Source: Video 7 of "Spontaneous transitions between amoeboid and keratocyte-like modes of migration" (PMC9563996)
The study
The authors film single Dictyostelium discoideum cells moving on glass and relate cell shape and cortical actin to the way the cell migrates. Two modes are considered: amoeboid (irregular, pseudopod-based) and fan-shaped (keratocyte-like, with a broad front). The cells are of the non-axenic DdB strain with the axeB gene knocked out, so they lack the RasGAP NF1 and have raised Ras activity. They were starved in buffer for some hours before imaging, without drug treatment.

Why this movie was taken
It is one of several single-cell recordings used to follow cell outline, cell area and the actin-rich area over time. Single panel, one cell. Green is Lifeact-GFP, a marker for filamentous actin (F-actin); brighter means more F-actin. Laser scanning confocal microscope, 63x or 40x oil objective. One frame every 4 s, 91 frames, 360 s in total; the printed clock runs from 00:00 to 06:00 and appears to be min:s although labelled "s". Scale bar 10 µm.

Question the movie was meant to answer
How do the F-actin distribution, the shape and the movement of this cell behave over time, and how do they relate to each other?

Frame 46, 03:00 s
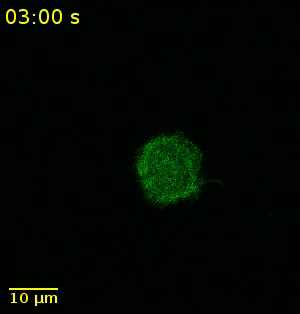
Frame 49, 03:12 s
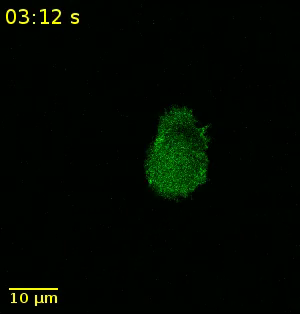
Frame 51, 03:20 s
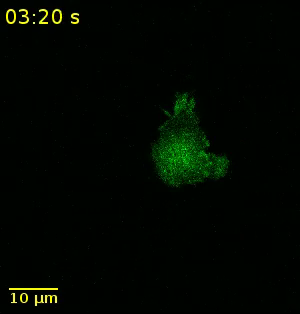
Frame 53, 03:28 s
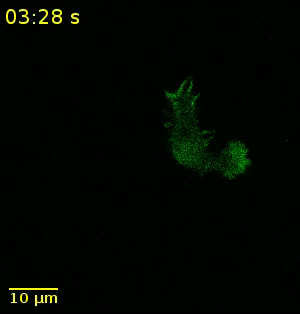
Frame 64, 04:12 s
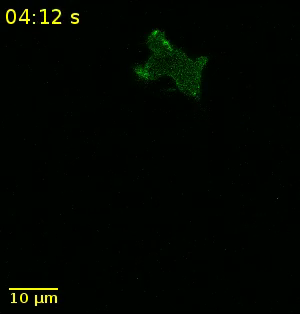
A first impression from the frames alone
One untreated cell switches from a wave-filled, fan-like state to amoeboid movement within about half a minute. Seen: a footprint filled about 70% with F-actin, of nearly constant area and moving steadily, becomes a dim, elongated cell with edge patches. Its area then varies and is about 40% lower on average, and it travels along its long axis with faster runs and sharp turns. No drug is added. Inference: the cell has two alternative cortical states, and the ventral field, probably an actin wave, decides which one it is in. Loss of NF1 would permit the wave state but evidently does not lock it in. Only one switch, in one direction, is recorded. The early state lacks a textbook bright front band, so calling it 'fan' is an interpretation.

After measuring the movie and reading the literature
Known switch from fan-like to amoeboid crawling
When the sheet of actin under this amoeba collapses, the cell changes within about a minute from a broad, steadily gliding shape to a smaller, irregular crawler, which is exactly what the source paper used the movie to show.

First, what failed or could not be tested. That the actin field decides the mode of movement is not shown: there is no perturbation, z-stack, wave marker or NF1-positive control. Temporal order, the one test available, does not support it as a rule: coverage fell before area in 2 of 5 falls and after it in 3 of 5, across three cells.

The observation itself holds, for one cell and one switch. Until frame 42 the cell is round, its underside largely covered with F-actin, its footprint steady at 191±7 µm², gliding at about 8 µm/min on a nearly straight path. After frame 55 the footprint averages 122±18 µm², 36% less. The bright field is gone, F-actin sits in edge patches, and the elongated cell moves in faster bouts (median 15-18 µm/min) with little net progress, mostly along its long axis (median angle 9°; 59° before, when the axis was poorly defined).

In this cell the field dims by about a fifth at frames 42-44, partly perhaps through slight defocus, and collapses within about 12 s around frames 50-53, by which time edge sharpness has recovered. Area reaches half-fall three frames later. On the way the cell is drawn into two arms and one is withdrawn. That split is not seen in the Video 2 fall or the first Video 1 fall, and Video 2 also became two-lobed earlier without leaving its high-coverage state for good. It is therefore not evidence of a general route.

Switches between the same two states occur in 3 of the 4 other movies opened; the fourth, a short fan recording, stays put. Coverage is better fitted by two components in four of four long recordings, which supports but does not prove bistability, because frames are correlated and some traces included a neighbouring cell.

The best explanation is breakdown of the basal actin wave with return to amoeboid movement. The source paper says just this. Figure S5 is this very cell and plots its wave-area ratio with two peaks. Figures 2-4 show switches in both directions in other cells, Figure S7 simulates the breakdown, and the text calls the modes distinct coexisting states. The reader's caution over 'fan' is fair: the published ratio before breakdown sits mostly at 0.4-0.5, around or below the paper's 0.5 line, though thresholds were set by hand.

The nearest other paper opened, PMC8666840, also ties these modes to actin waves. Only a few descriptive numbers remain as new.

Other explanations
1. Focus drift or ventral detachment as sole cause: about 5%. For: softer halo at f43-46. Against: halo recovered by f49, sharp protrusions and edge patches persist, shape and motion change together.
2. Bleaching: under 1%; flat before and after, abrupt fall; other cells regain brightness.
3. Shape or adhesion change comes first and the wave loss follows: about 15% for Video 7. For: area led coverage in 3 of 5 falls. Against: here coverage led by 3 frames. Not excluded without perturbation.
4. Abortive cytofission as the proximate route: about 15%, compatible with wave breakdown. For: two arms at f51-57. Against: field already dimmed at f42-44; the Video 2 fall shows one shrinking patch and no two-arm split, nor does the first Video 1 fall; and Video 2 took a two-lobed form at frames 160 and 220 without losing high coverage for good.
5. An unstable extended wave rather than a locked fan: about 20%, a labelling matter. For: the published Q is mostly 0.4-0.5, at or below the paper's 0.5 line, and no bright front band. Against: persistent movement for about 165 s (net/path 0.92).

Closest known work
PMC9563996 (opened; checks, figures above): same cell, same observation, same interpretation. Left as new: only my speed, axis-to-velocity and half-fall timing numbers, not a new finding.
PMC8666840 (nearest other paper, opened): Dictyostelium fan-shaped, oscillatory and amoeboid cells with modes tied to actin waves and traction forces; it differs in measuring forces and in how cells were made fan-shaped.
PMC6799977 (abstract only): model in which modes arise from waves coupled to mechanics.
PMC5394931 (Miao 2017; not in the open collection): known only via the source paper, which reanalyses its cells in Figure S3.

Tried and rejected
Against my earlier reading: 'the field goes first' holds in only 2 of 5 falls and is withdrawn as a rule; a two-lobe route is not seen in the Video 2 or first Video 1 fall. Bleaching, saturation and repeated frames rejected; focus by edge halo leaves at most a contribution at f43-46. Largest-object traces swapped cells in Video 1 after 365 and early Video 3; retracked by nearest cell, still unreliable in Video 3 before frame 61, where a listed fall (34-44) is discarded. Net/path above 1 for f47-54 is a subsampling artefact and not used. Literature search for cytofission found no direct open match. Untestable here: PI3K/Ras perturbation, z-stacks, NF1-positive control.

